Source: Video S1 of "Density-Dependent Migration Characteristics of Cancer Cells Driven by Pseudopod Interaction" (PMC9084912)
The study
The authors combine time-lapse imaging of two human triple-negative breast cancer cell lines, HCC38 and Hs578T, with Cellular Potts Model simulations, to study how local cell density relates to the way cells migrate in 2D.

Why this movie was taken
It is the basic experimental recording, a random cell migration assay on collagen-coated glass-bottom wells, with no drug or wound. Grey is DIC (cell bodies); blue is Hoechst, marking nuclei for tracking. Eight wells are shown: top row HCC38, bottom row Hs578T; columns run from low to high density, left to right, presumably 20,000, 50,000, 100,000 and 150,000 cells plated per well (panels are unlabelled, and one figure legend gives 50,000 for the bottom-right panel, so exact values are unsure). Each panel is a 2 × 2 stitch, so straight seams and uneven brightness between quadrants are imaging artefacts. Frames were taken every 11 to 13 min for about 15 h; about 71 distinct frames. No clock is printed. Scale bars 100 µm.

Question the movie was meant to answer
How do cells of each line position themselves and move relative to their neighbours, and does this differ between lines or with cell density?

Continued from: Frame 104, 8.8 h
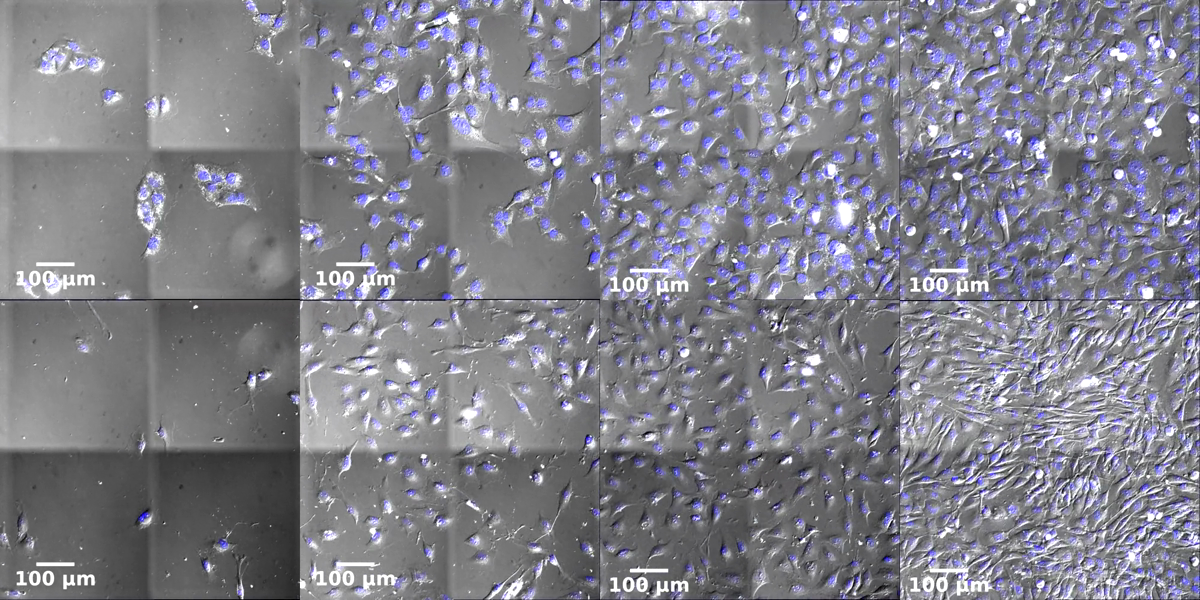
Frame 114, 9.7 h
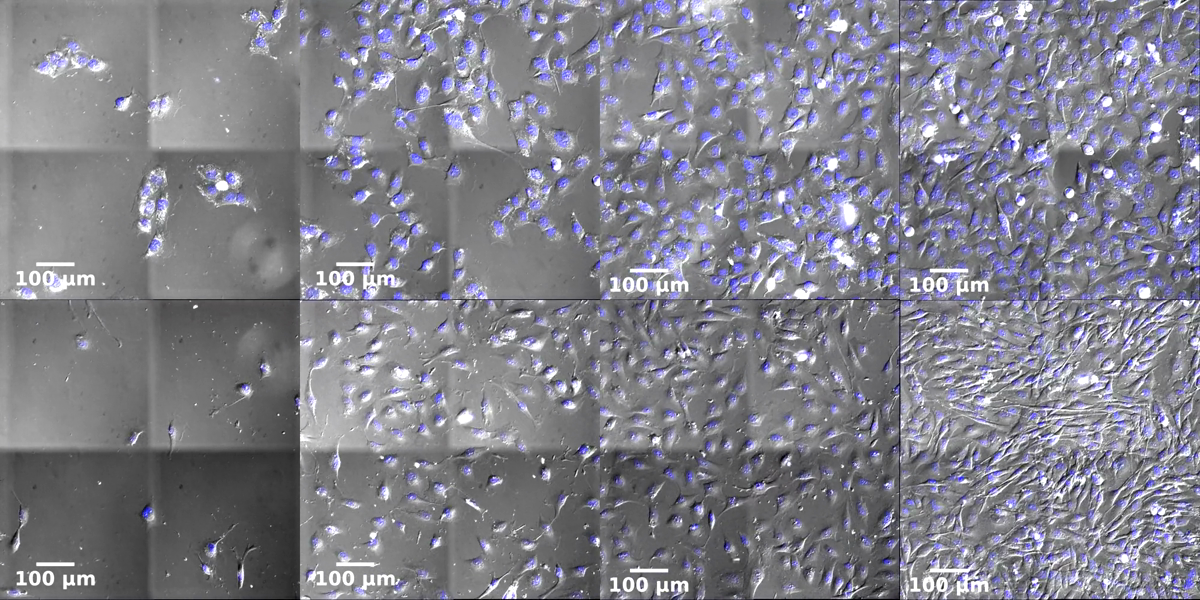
Hs578T cells can end even a long contact. In the sparsest well, two cells that had kept touching since the first hours let go between 8.8 and 9.7 h: they stretch along their shared axis, then sit about 70 µm apart, and another nearby pair widens from about 65 to 105 µm. Movement away on both sides would fit contact inhibition of locomotion, but hours of contact beforehand do not fit a prompt version of it; random crawling could also part them.

HCC38 does the opposite. The cell that left the elongated island keeps closing on the compact pair, advancing about 35 µm and almost reaching it, so departure from one group becomes recruitment to another. Inside the right-hand island, a spread edge cell pulls free at about 9.3 h and by 9.4 h is a sphere lying over its neighbours, roughly 45 µm away; mitotic rounding or loss of adhesion could explain it. At the next density, a cell draws a thin process of over 100 µm along the gap. At the third density the large gap has almost disappeared.

In dense HCC38, some bead-like cells condense into compact bodies, supporting apoptosis. Smooth round cells also appear around the central gap, and their fate is open. The densest Hs578T layer stays aligned.

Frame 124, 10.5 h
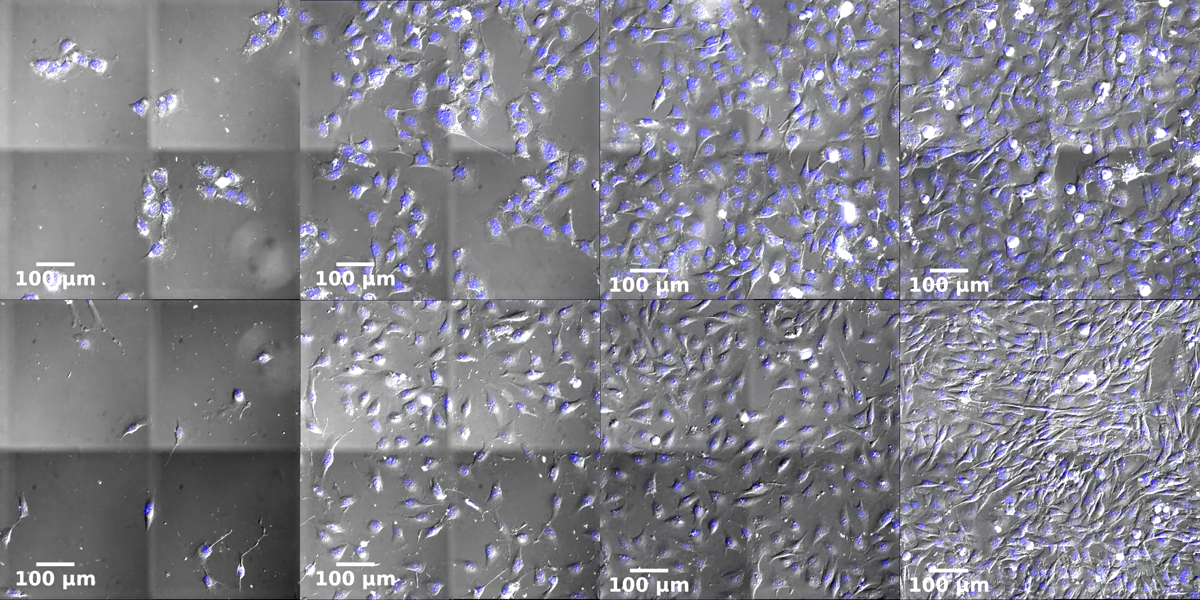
HCC38 recruitment is now completed: in the sparsest well, the cell that left the elongated island reaches the compact pair by 10.5 h, and the three form one small group. Its partners scarcely move to meet it, so its own crawling probably closes the distance, with adhesion then slowing it. This shows an island growing by capture, not only division. The rounded cell in the right-hand island has stayed round for an hour and looks slightly lobed by 10.5 h, but division, blebbing and detachment cannot be separated. At the third density, the large gap is fully occupied by 10.3 h.

Hs578T neighbours do the reverse. The pair that let go by 9.7 h widens its spacing from about 70 to 115 µm as both cells move away, strengthening the case that parting is directed, although it is still one pair.

In dense HCC38, a spindle cell rounds up between 9.9 and 10.1 h and stays round, probably entering mitosis, while at least two other sites become bead-like, suggesting further apoptosis. Smooth round cells beside the central gap persist, and a process inside it retracts instead of filling it. Dense Hs578T alignment persists.

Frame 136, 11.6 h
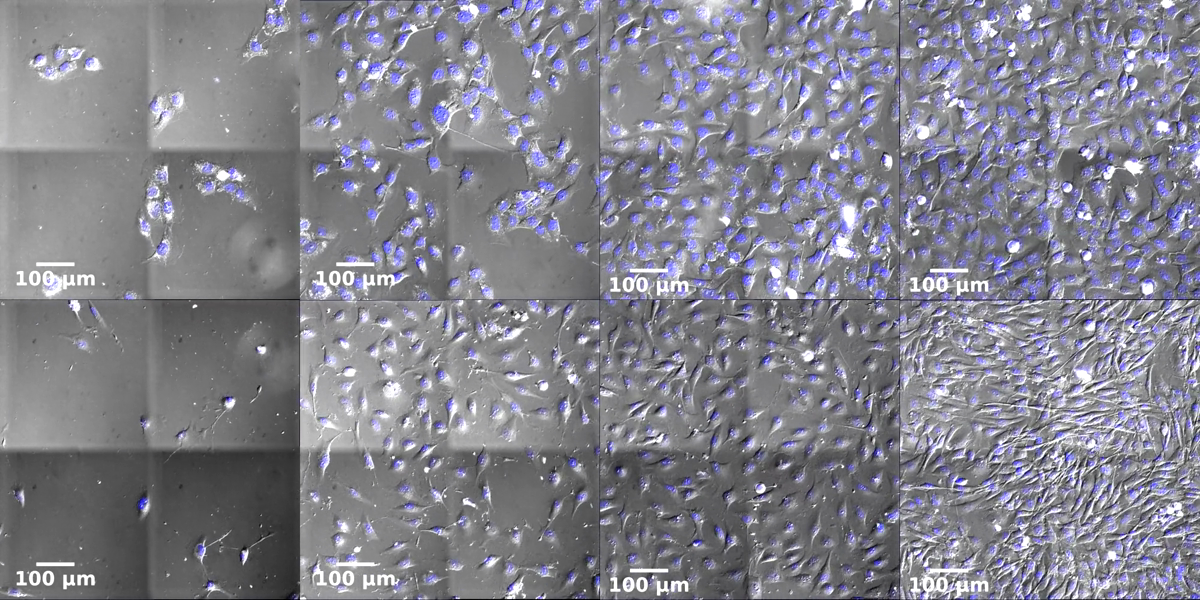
Hs578T cells that parted keep going their separate ways. In the sparsest well, the pair that had reached about 115 µm widens further to about 150 µm, each cell still moving away from the other. Such persistence fits repolarization on release, as in contact inhibition of locomotion, better than a random step would, but a second pair behaves differently: after parting earlier, it closes from about 125 to 105 µm because one cell turns back. No single rule covers both. As one cell of the widening pair advances behind a long leading process, its branched rear process breaks off between 11.1 and 11.4 h and stays behind as a Hoechst-free fragment about 55 µm long, probably cytoplasm whose adhesions outlasted its neck. Another cell moves about 40 µm toward the tip of its own extension, so that process probably served as a leading anchor.

The recruited HCC38 group tightens. Its outlying cell draws in against its partners, mainly between 10.7 and 11.1 h, and the group stays compact, consistent with adhesions broadening after capture.

In dense HCC38, smooth round cells near the gap diverge: one stays round, one becomes a doublet-like or fragmented body by 11.1 h, and another becomes part of an irregular mass beside a bead-like cell. Division and death probably coexist there. A flattened cell spreads a curved front nearby, but the gap persists. Dense Hs578T cells stay aligned.

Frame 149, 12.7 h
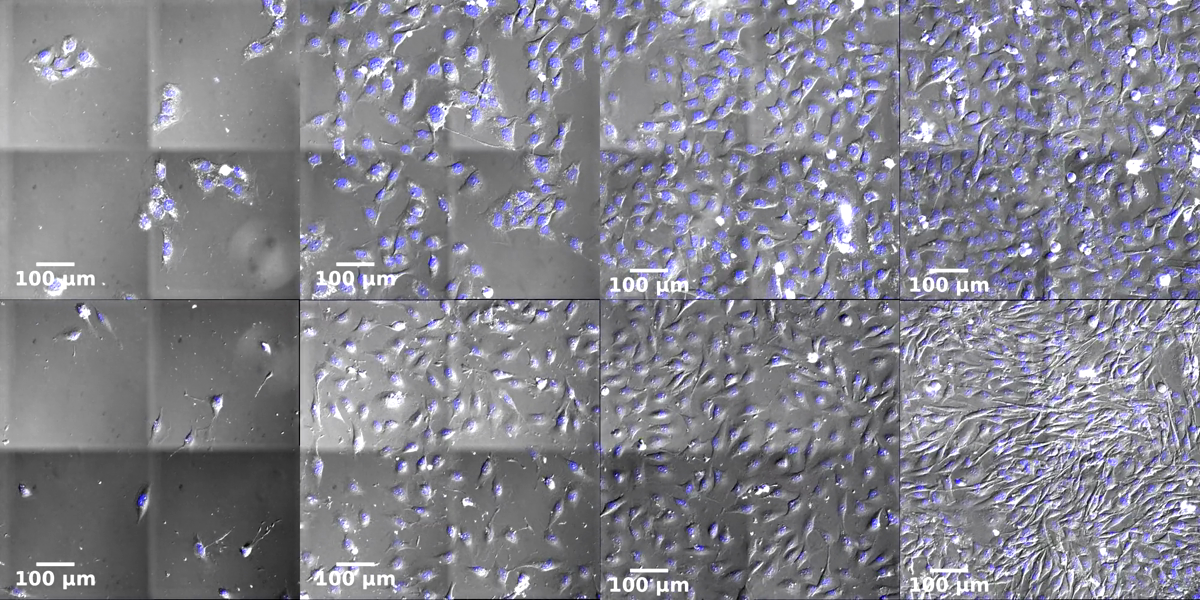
HCC38 islands are being remodelled from within. In the sparsest well, the six-cell elongated island rounds up, its length-to-width ratio falling from about 2.2 to 1.6 by 12.4 h at nearly constant area; one cell takes the upper rim while a small space opens among the others. The central island stretches instead, and its lowest cell is left with little more than a thin process pointing back to the rest. Actomyosin tension and local crawling could drive both changes, with neighbours sliding past one another. The recruited group lines up but stays joined.

In dense HCC38, death is clearer than division. One smooth round cell turns irregular by 12.2 h, then lobed, and another becomes lumpy by 12.7 h, both probably apoptotic. The irregular mass by the central gap condenses into one body, and the gap itself is reduced to a thin crescent as neighbours spread in. A round cell beside it has persisted for hours, making normal mitosis unlikely. At the third density, a new clear area grows at the other side of the field after the first gap closed, so gaps here are transient.

In the sparsest Hs578T well, the separated pair widens to about 190 µm, while one of its cells approaches another from about 235 to 175 µm. The Hoechst-free fragment stretches to about 100 µm. Dense Hs578T alignment persists.

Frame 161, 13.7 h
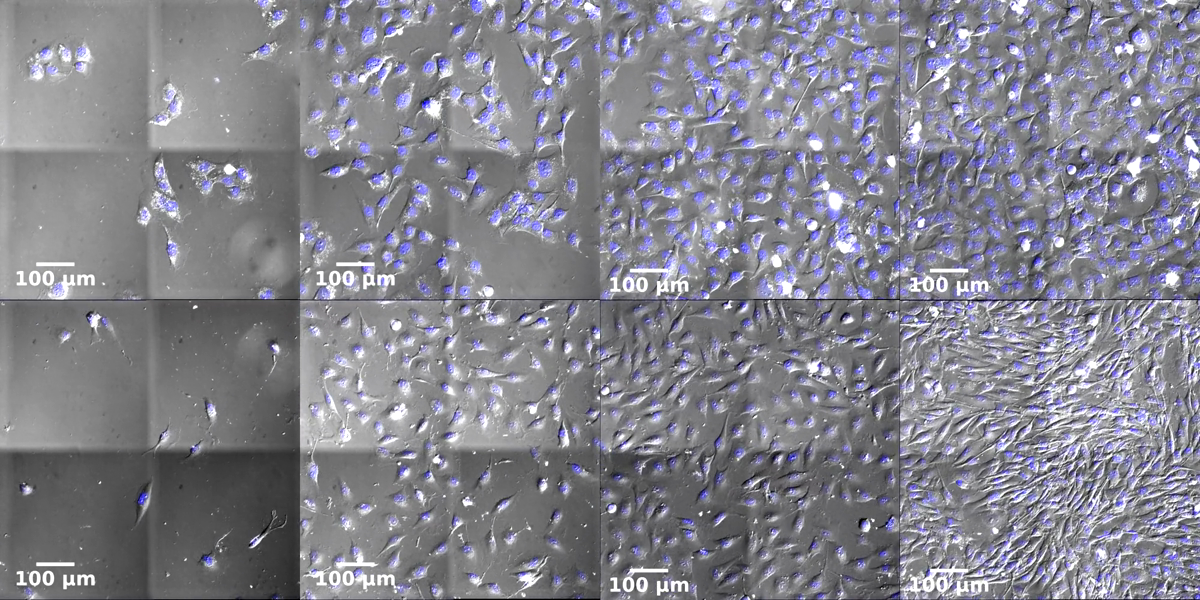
HCC38 islands are changing shape reversibly. In the sparsest well, the island that had rounded up elongates again, its length-to-width ratio returning to about 2.0 by 13.7 h, with its cells in two loose tiers and the area unchanged. Adhesions probably keep neighbours connected while each crawls, though parts of the borders have thinned. At the next density, an island draws out a pointed end beside open space, its border straight as if under tension.

In dense HCC38, a bead-like mass breaks up from 12.9 h and largely disperses, fitting late apoptosis, though loose debris could also drift away. At the third density, an elongated Hoechst-bright body becomes compact by 13.4 h, probably dying cells condensing. The central dense gap is now filled, while the two round cells beside its site remain round, making prolonged arrest or poor attachment likelier than ordinary mitosis.

In the sparsest Hs578T well, the separated pair reaches about 230 µm. The fragment left by one of them meets the other by about 13.5 h, so a cell can contact a neighbour's detached cytoplasm. A cell whose process pointed away from its neighbour moves its body roughly 40 µm along it and branches at the tip, so that process was a leading extension. Dense Hs578T cells stay aligned.

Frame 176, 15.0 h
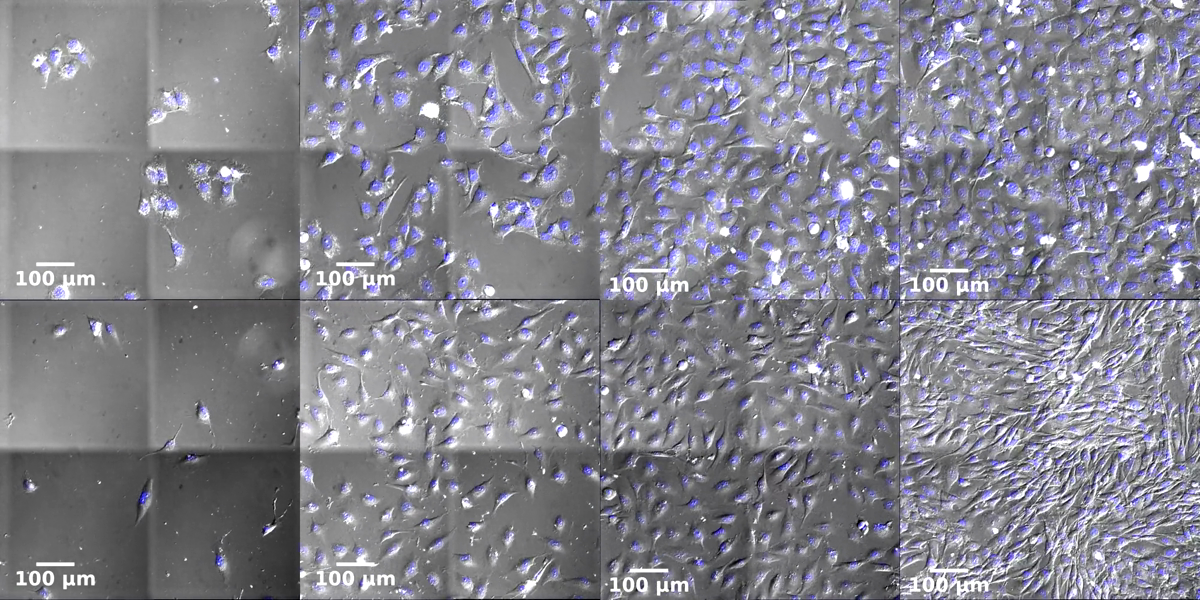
HCC38 islands keep reshaping, and one is coming apart. In the sparsest well, the elongated island becomes rounder again by 14.6 h, and the cell that sat on its upper rim crosses through the middle to the lower rim, moving about 45 µm. Neighbour exchange of this kind needs contacts that slide or re-form. The central island divides into an upper pair, a lower pair and single cells with clear spaces between them, so cohesion here is loose. At the next density, the island's pointed end shortens, so it was a temporary protrusion.

In dense HCC38, two smooth round cells become irregular or branched by 14.1 h, and another stays round through 14.7 h before turning lumpy by 15.0 h, all probably apoptotic. The round pair beside the filled gap still persists, as does the round cell in the sparse right-hand island, first seen at 9.4 h and so unlikely to be in normal mitosis.

In the sparsest Hs578T well, what looks like a cell's long tail is the fragment shed by its former partner: it breaks into remnants, and the cell ends about 40 µm toward that side. The densest layer stays aligned, more visibly than at the start. Nuclei there cover about 19 µm in an hour, close to the 19 µm of sparse Hs578T cells at this stage, so crowding has not stopped them.

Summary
Both lines crawl on collagen without external cues, but they arrange themselves differently. HCC38 cells favour contact. From 0.0 h they sit in islands or connected sheets, and their islands reshape more than they travel. Small contacts break and re-form: a sparse-well chain came apart by 3.9 h, cells changed partners by 4.6 h, and a cell leaving an island by 8.7 h joined another group by 10.5 h. One island rounded up by 12.4 h, lengthened by 13.7 h and rounded again by 14.6 h while its cells swapped places; another split into clumps by 15.0 h. Actomyosin tension acting through adhesions probably contributes, with crawling. Gaps were not fixed: the large third-density gap lost about half its clear area by 6.4 h and was filled by 10.3 h, while a new one grew elsewhere. Gaps in the dense layer also opened and closed.

Hs578T spindle cells are mostly dispersed, repeatedly extending and losing processes. Some contacts last: one pair stayed linked until 4.1 h and another kept touching for about nine hours, then separated from about 30 µm at 8.8 h to 230 µm by 13.7 h. A different pair met by 7.7 h, parted and came back to 70 µm by 15.0 h. In the densest well cells formed an aligned layer. Dense HCC38 showed a few probable divisions and, from 7.2 h, many probable deaths.

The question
Positioning differs clearly between lines: in the sparsest wells at 0.0, 7.7 and 15.0 h, HCC38 cells are grouped while Hs578T cells are mostly dispersed. HCC38 cells tend to stay with neighbours, though they can leave and be recruited (8.7 to 10.5 h). Hs578T cells neither stick nor reliably avoid: contacts last from under an hour to about nine hours, and one pair's long separation fits contact inhibition of locomotion while another's return does not. Density changes arrangement: HCC38 islands give way to sheets, and separate Hs578T spindles to an aligned layer. It changes speed little: nuclei moved a median of about 17–22 µm in an hour in seven wells, against about 14 µm in the sparsest HCC38 islands, and kept moving persistently over two hours. Dense Hs578T cells began slower, about 14 µm, and reached about 20 µm by 5 h. These are one well per condition, using only nuclei that could be followed reliably, so replicate wells are needed, and speed should be compared with each cell's local neighbour count.

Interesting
Bright rounded and bead-like HCC38 bodies were already common in the dense well at 0.0 h, and their total area rose by about half, mostly after 8 h. Crowding, nutrient depletion or Hoechst phototoxicity could cause this. Apoptosis is probable and its cause unknown. A caspase reporter, with unilluminated and Hoechst-free controls at each density, would test it.

Pieces of Hs578T cytoplasm without Hoechst signal detach and persist. One moved roughly 300 µm between 5.8 and 9.3 h, several times faster than its nucleated neighbours; another broke from a cell's rear between 11.1 and 11.4 h, stretched to 100 µm and met that cell's former partner. Enucleated cells are known to migrate on flat surfaces (PMC7500557). I am confident of the second detachment, less of the first fragment's origin. Membrane and actin reporters with faster imaging would show whether they crawl actively or are pulled.

Crowded Hs578T cells form aligned domains, and local alignment rises modestly from 0.0 to 14 h while dense HCC38 stays flat. Simulated monolayers gain such nematic order through intercellular friction and motility (PMC11459176), which would fit the rise in speed here, though cell shape and packing could suffice. Perturbing adhesion or contractility at fixed density would separate these.

